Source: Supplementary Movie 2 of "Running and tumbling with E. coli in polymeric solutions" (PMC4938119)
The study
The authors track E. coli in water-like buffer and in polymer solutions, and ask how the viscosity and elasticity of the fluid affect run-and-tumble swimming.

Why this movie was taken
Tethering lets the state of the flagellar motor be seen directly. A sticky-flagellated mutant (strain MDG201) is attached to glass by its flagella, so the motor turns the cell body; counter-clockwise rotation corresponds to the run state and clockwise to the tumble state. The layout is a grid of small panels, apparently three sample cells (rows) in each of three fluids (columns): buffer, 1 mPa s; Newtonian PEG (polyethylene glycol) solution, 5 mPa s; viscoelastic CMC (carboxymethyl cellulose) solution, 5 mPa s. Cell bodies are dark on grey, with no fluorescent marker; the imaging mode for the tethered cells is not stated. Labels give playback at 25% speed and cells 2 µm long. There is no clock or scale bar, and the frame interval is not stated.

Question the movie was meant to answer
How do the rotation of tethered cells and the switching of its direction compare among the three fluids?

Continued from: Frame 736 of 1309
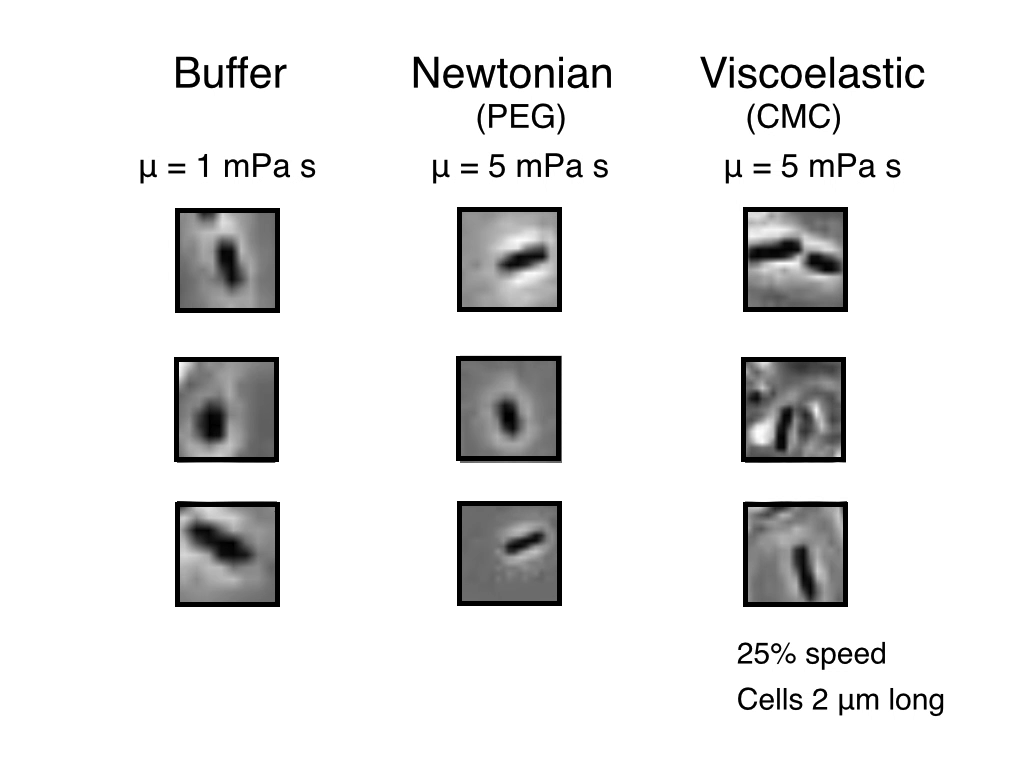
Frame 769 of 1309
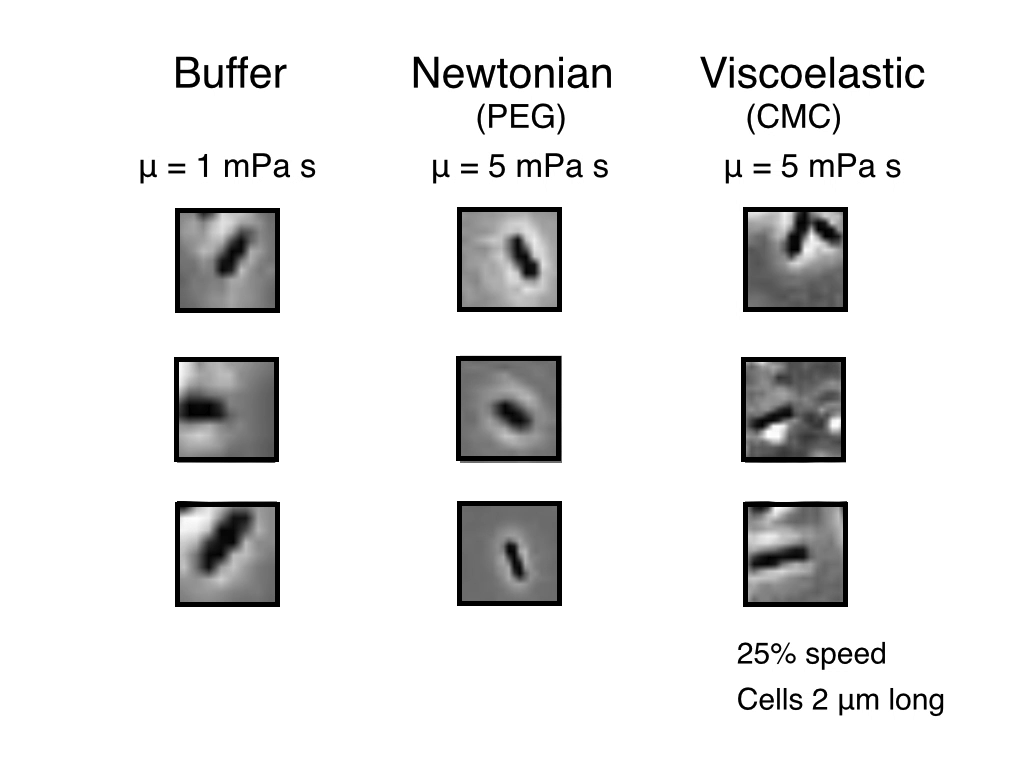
The upper PEG motor switches to clockwise, the tumble state, at about frames 736-760. After hundreds of frames of steady counter-clockwise turning, its body slows almost to a stop and goes back about 1.2 turns. It slows again and resumes counter-clockwise. Because this cell turns near mid-body, only its axis can be followed, but slow steps at both ends of the bout make reversal the simplest reading.

The lower CMC motor shows a shorter one: its free end swings back about 80° at 745-754 and then advances, for a net three-quarters of a turn where a steady run predicts 1.4. A short CheY-P-driven switch fits, although elastic recoil cannot be excluded for so small a movement.

The upper CMC motor makes about 1.7 counter-clockwise turns, sweeping past its neighbour without stalling, so the contact adds little lasting load. The lower PEG motor covers three-quarters of a turn counter-clockwise, its torque-drag balance unchanged, and the middle PEG motor about two.

The lower buffer cell runs counter-clockwise for about 2.7 turns, faster than any readable cell in polymer.

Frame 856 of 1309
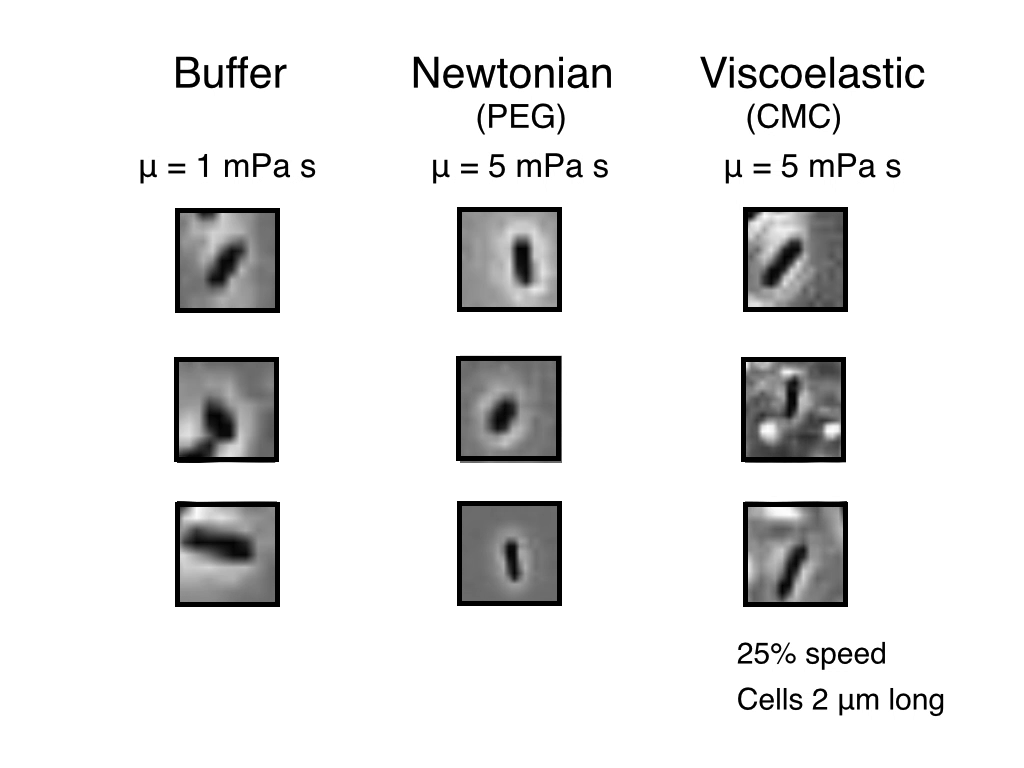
Three polymer motors reverse briefly between counter-clockwise runs. The middle PEG cell swings back about 0.9 turn at frames 784-793, the upper CMC cell about 75° at 787-796, and the lower CMC cell about 65° at 844-850. Each then resumes its earlier pace, leaving the lower CMC cell with just over three turns where a steady run predicts about 3.7. Short CheY-P-driven clockwise (tumble) episodes fit. The upper CMC cell's neighbour is still close during its reversal and has left by the end, so contact could explain that one.

The lower PEG motor shows no such event, completing about two counter-clockwise turns at its usual pace, and the upper PEG motor makes about 5.4. Cells sharing a fluid therefore differ, as independent motors with different CheY-P levels or stator numbers would.

In buffer, the lower motor turns counter-clockwise for nearly seven turns, slowing almost to a stop at 802-814 without clearly reversing, which could be a pause or an incomplete switch. A second dark body, probably another cell, comes up against the middle buffer cell and moves around it, and that cell keeps turning. Its direction is still uncertain.

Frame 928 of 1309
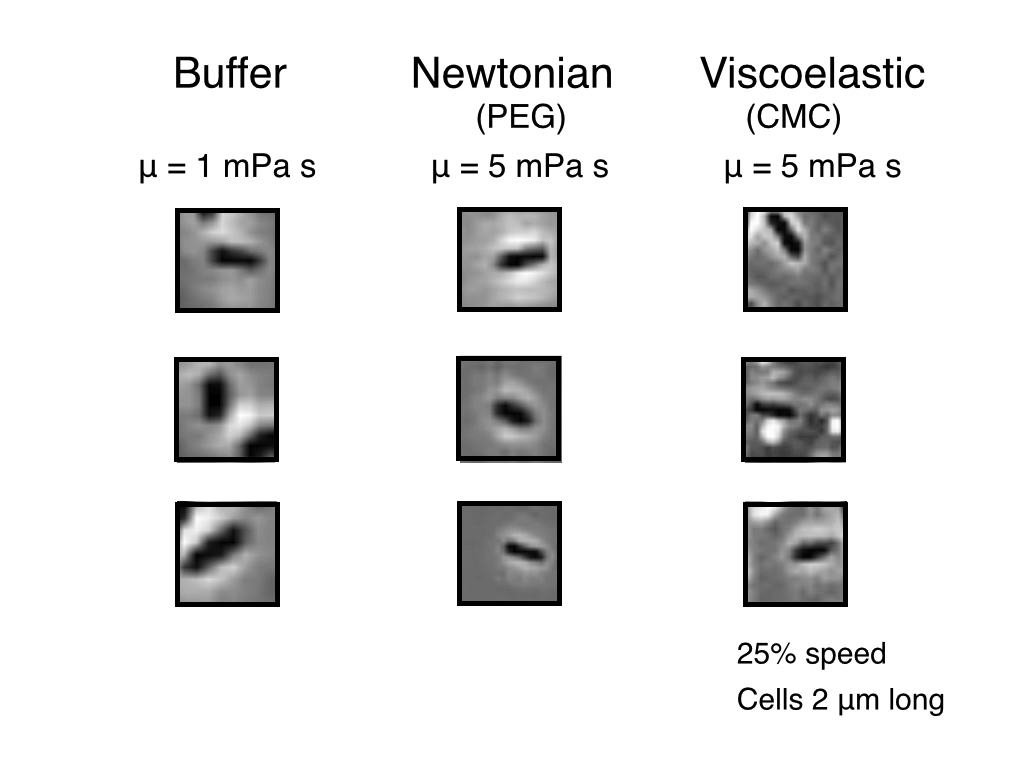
The lower PEG motor makes a brief reversal: its free end stops advancing near frame 868, backs up about 35° over 12 frames, then resumes counter-clockwise. The net gain is about 1.2 turns where a steady run predicts 1.4-1.5. A short clockwise (tumble) episode fits best, probably CheY-P at the switch, though a snag or tether recoil remains possible for so small a movement. The middle PEG cell falters at about the same time, near 871-880. Its image is too coarse to size the reversal, and nothing links the two motors but the fluid.

The lower CMC cell gains about 2.3 turns instead of the expected three, in part because it backs up twice by about 25°, near 910 and 916. The upper CMC motor makes about 3.7 steady counter-clockwise turns with its neighbour away.

In buffer, the lower motor makes a full switch, about 1.3 clockwise turns at 862-877, at close to its forward pace. Its reversals are thus faster and larger than those of the polymer cells in the same stretch, as lower drag predicts. The neighbour of the middle buffer cell moves to the edge of its reach while that cell keeps turning.

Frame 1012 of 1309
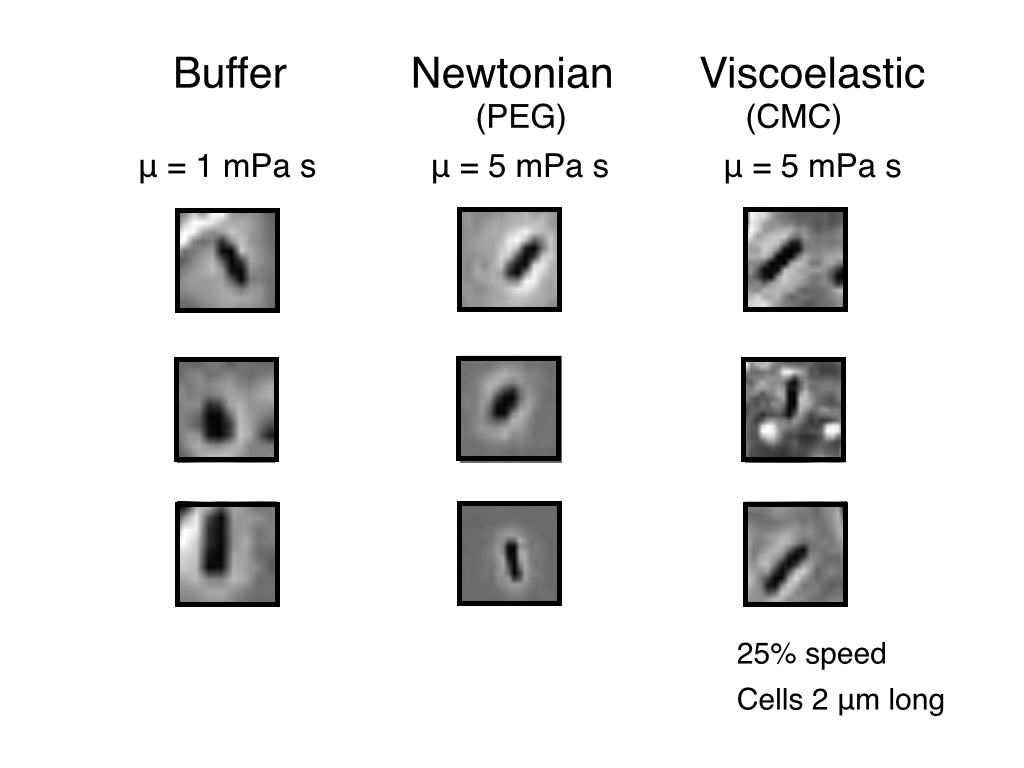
The middle PEG motor switches to clockwise, the tumble state, at frame 988 and is still turning that way at the end. It reverses within one sample and keeps about the same speed. That is what a flip of the rotor's switch under constant torque should look like, and not a loss of stators.

The lower PEG motor is in a steady counter-clockwise run and covers about 1.8 turns in 84 frames, matching its usual pace, so its earlier lapse was transient.

The lower CMC motor runs normally, then swings back about 130° clockwise at frames 991-1003 and recovers before the end. Its net gain is about 2.6 turns where a steady run predicts about 3.6. The upper CMC motor completes about 4.3 counter-clockwise turns, so its partner's reversal is specific to that motor and not a fluid-wide change.

The lower buffer motor switches most often here, with clockwise bouts at 958-976, 994-1000 and again from 1009. Such crowding of short switches suggests a motor near the steep part of its CheY-P response, but that is a guess. The upper buffer clip starts again near frame 938.

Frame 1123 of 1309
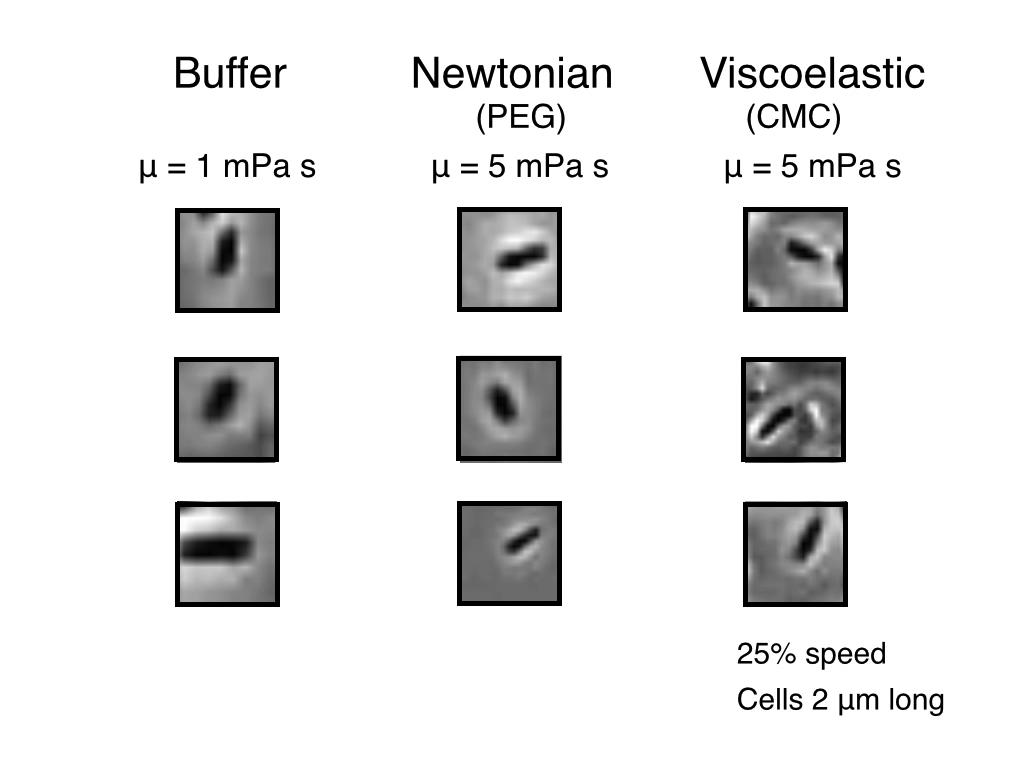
The lower CMC motor reverses three times: about 95° clockwise at frames 1027-1036, 150° at 1078-1093 and 185° at 1108-1120, each followed by its normal counter-clockwise pace. Its net gain is only about 1.5 turns where a steady run predicts 4.8. The steps back are seen directly, so these are short clockwise (tumble) episodes, probably CheY-P-driven, that have become more frequent in this motor.

The lower PEG motor also switches, backing up about 135° in steady steps at 1051-1075, a longer reversal than its last, and then resumes.

The middle PEG motor turns clockwise until about 1105 and then stops; its body holds one angle to the end while the image keeps changing slightly, so this is not a held frame. A stall, a snag or a long motor pause would look alike.

The upper CMC cell runs counter-clockwise for about 5.3 turns beside dark neighbours, with one backward step of about 20°. The upper PEG cell makes about 6.4 turns without a clear reversal.

The lower buffer motor alternates rapidly, clockwise at 1012-1024, 1051-1081, 1084-1090 and 1108-1123.

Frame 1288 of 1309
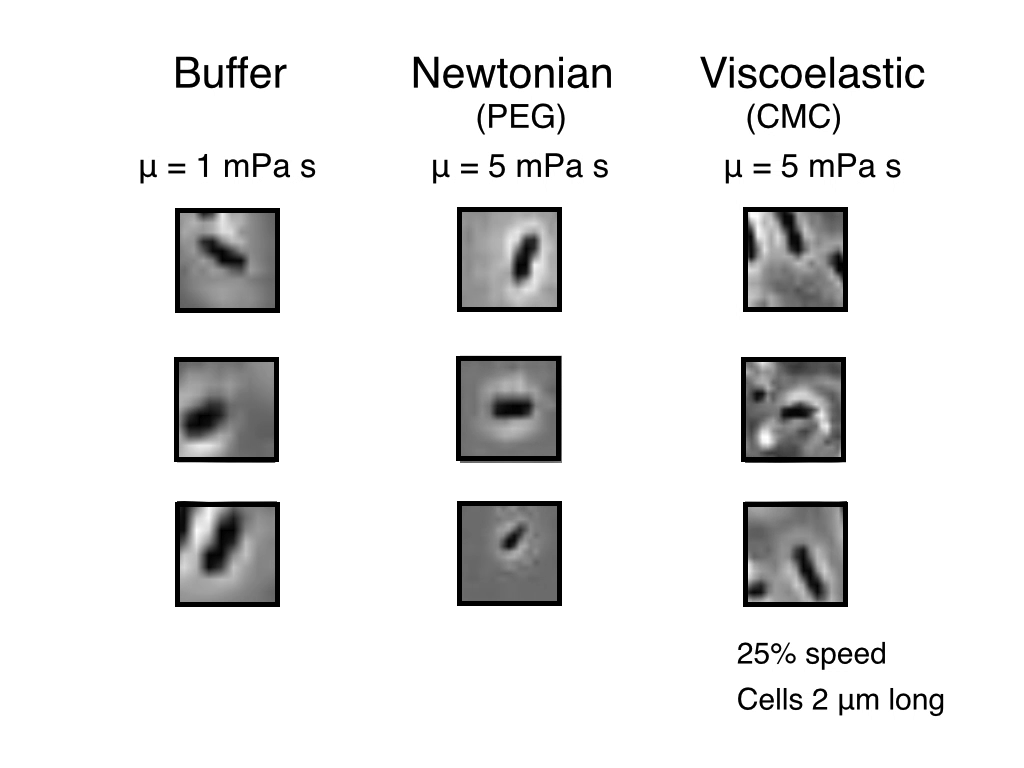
The middle PEG motor starts turning again near frame 1156, still clockwise, the tumble state, makes about nine turns and stops near 1282. Restarting at full pace argues against stator loss during its halt and favours a temporary block or pause.

The lower CMC motor reverses about six times, near 1159, 1200, 1215, 1232, 1258 and 1282, by about 35-130° each, so it gains only about 3.6 turns in 165 frames where a steady run predicts seven. The upper CMC motor, in the same fluid, makes about 8.4 counter-clockwise turns without reversing, neighbours and all. That difference must lie in the cells, perhaps in CheY-P level or tether, and not in elasticity alone.

The lower PEG motor makes about three counter-clockwise turns, slightly below its usual 3.3, because it backs up about 120° at 1279-1288.

The lower buffer motor turns clockwise at 1153-1174, briefly near 1200 and at 1252-1270; its unchanging image after 1282 is probably a held frame.

The study's authors attribute tumble suppression to viscosity and faster swimming mainly to elasticity. Frequent switching in buffer against rare switching in PEG fits the first; these sample cells do not test the second.

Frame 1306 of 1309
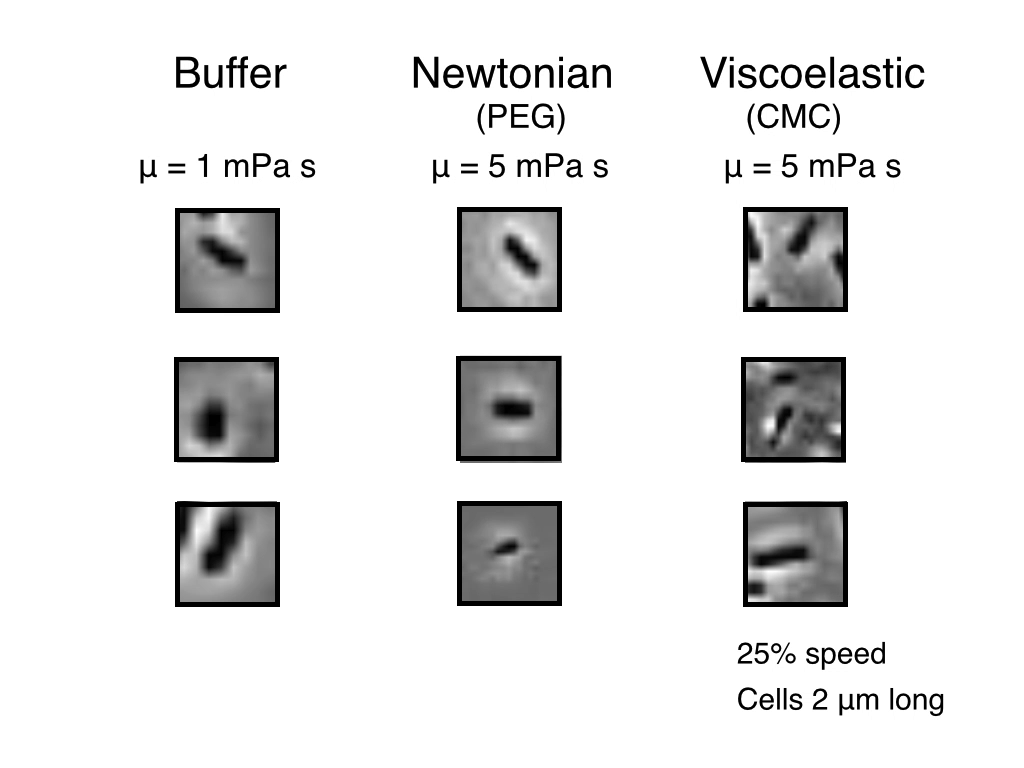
Three motors are still visibly turning their cells, all counter-clockwise, the run state. The upper CMC cell sweeps through successive angles for almost 0.9 turn in 18 frames, at its established pace despite its neighbours. The lower CMC cell gains about 0.7 turn, slowing over its last two steps. The lower PEG cell gains about 0.4, close to its usual pace, before its image stops changing near frame 1300.

The other six bodies become or remain unchanging, in all three fluids. Their images freeze completely between about frames 1282 and 1297, so these clips have ended on held frames, not with motor stalls. The middle PEG cell is the exception: it had already stopped turning while its image was still changing.

The movie thus shows runs interrupted by real reversals in all three fluids, shortest and most closely spaced in buffer. Speeds are also highest in buffer on average. PEG and CMC overlap in both speed and switching, so with three cells each and unknown stator numbers, these clips support an effect of viscosity but cannot isolate one of elasticity.

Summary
Each cell is tethered by a sticky flagellum, so its motor turns the body against fluid drag. In *E. coli* generally, proton flow through MotA/MotB stators supplies torque and CheY-P promotes clockwise rotation. After a held opening, all nine cells rotate by about frame 49. Most readable motors run mainly counter-clockwise (the run state) and are interrupted by clockwise (tumble) bouts. Median counter-clockwise paces, in turns per frame, are about 0.063 and 0.091 for the upper and lower buffer cells, 0.06, 0.063 and 0.021 for the PEG cells from top to bottom, and 0.048, 0.043 and 0.041 for the CMC cells. Clockwise turning is about as fast in each cell, so torque changes sign more than size. Sustained clockwise bouts include the upper CMC cell (46-103, 265-337), the lower PEG cell (226-271), the lower CMC cell (229-274, 673-700) and the middle PEG cell (616-691, 988-1105, 1156-1279). The middle CMC clip is only 78 frames, repeated, and the upper buffer clip repeats every 448 or so; their replays are not new events. Six clips are frozen by about 1297.

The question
For these sample cells, the movie answers it in part. Rotation is faster on average in buffer, though by less than the fivefold that viscosity alone would predict at constant torque, and one buffer cell only matches the fastest PEG cells. Switching is also most frequent there. The upper buffer motor makes about seven clockwise bouts in its 448-frame clip and the lower one about 20 in some 1,240 frames, most lasting 10-30 frames. Over similar lengths the PEG motors make about two to five clear bouts each, the upper CMC motor about seven and the lower CMC motor about sixteen. This agrees with the authors' own description of the movie, that rotational speed and switching frequency both fall as viscosity rises. PEG and CMC overlap in speed, and CMC does not switch less than PEG, so no effect of elasticity can be assigned. Best frames: 340-451 (steady polymer runs, switching buffer cells), 226-271 and 673-700 (clear reversals). The middle buffer cell's direction is uncertain, because it moves about a quarter-turn between the frames examined.

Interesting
1. The lower CMC motor reverses far more often than the upper one in the same fluid, especially after frame 990. Cells may differ in CheY-P level, or one tether may snag and recoil. I am confident of the difference, not its cause. Repeating this in a *cheY* deletion, which should not switch, would separate switching from recoil.

2. Fewer switches in PEG fit load acting on the motor itself. In other work, a sudden rise in viscous load made *E. coli* motors rotate only counter-clockwise, and switching recovered within minutes as stators were recruited (PMC8440544). Whether these motors had time to adapt is unknown; confidence is moderate with so few cells. Following one tethered cell while buffer is exchanged for PEG would test it.

3. The middle PEG motor turns clockwise for long stretches, stops at 706-715, 1105-1156 and after 1282, and restarts at full pace. A snag, a neighbouring surface or a motor pause could do this, and stator loss is unlikely given the restart. I am confident of the stops, unsure of the cause. Pulling gently on the stalled body with an optical trap would show whether the motor is still pushing.

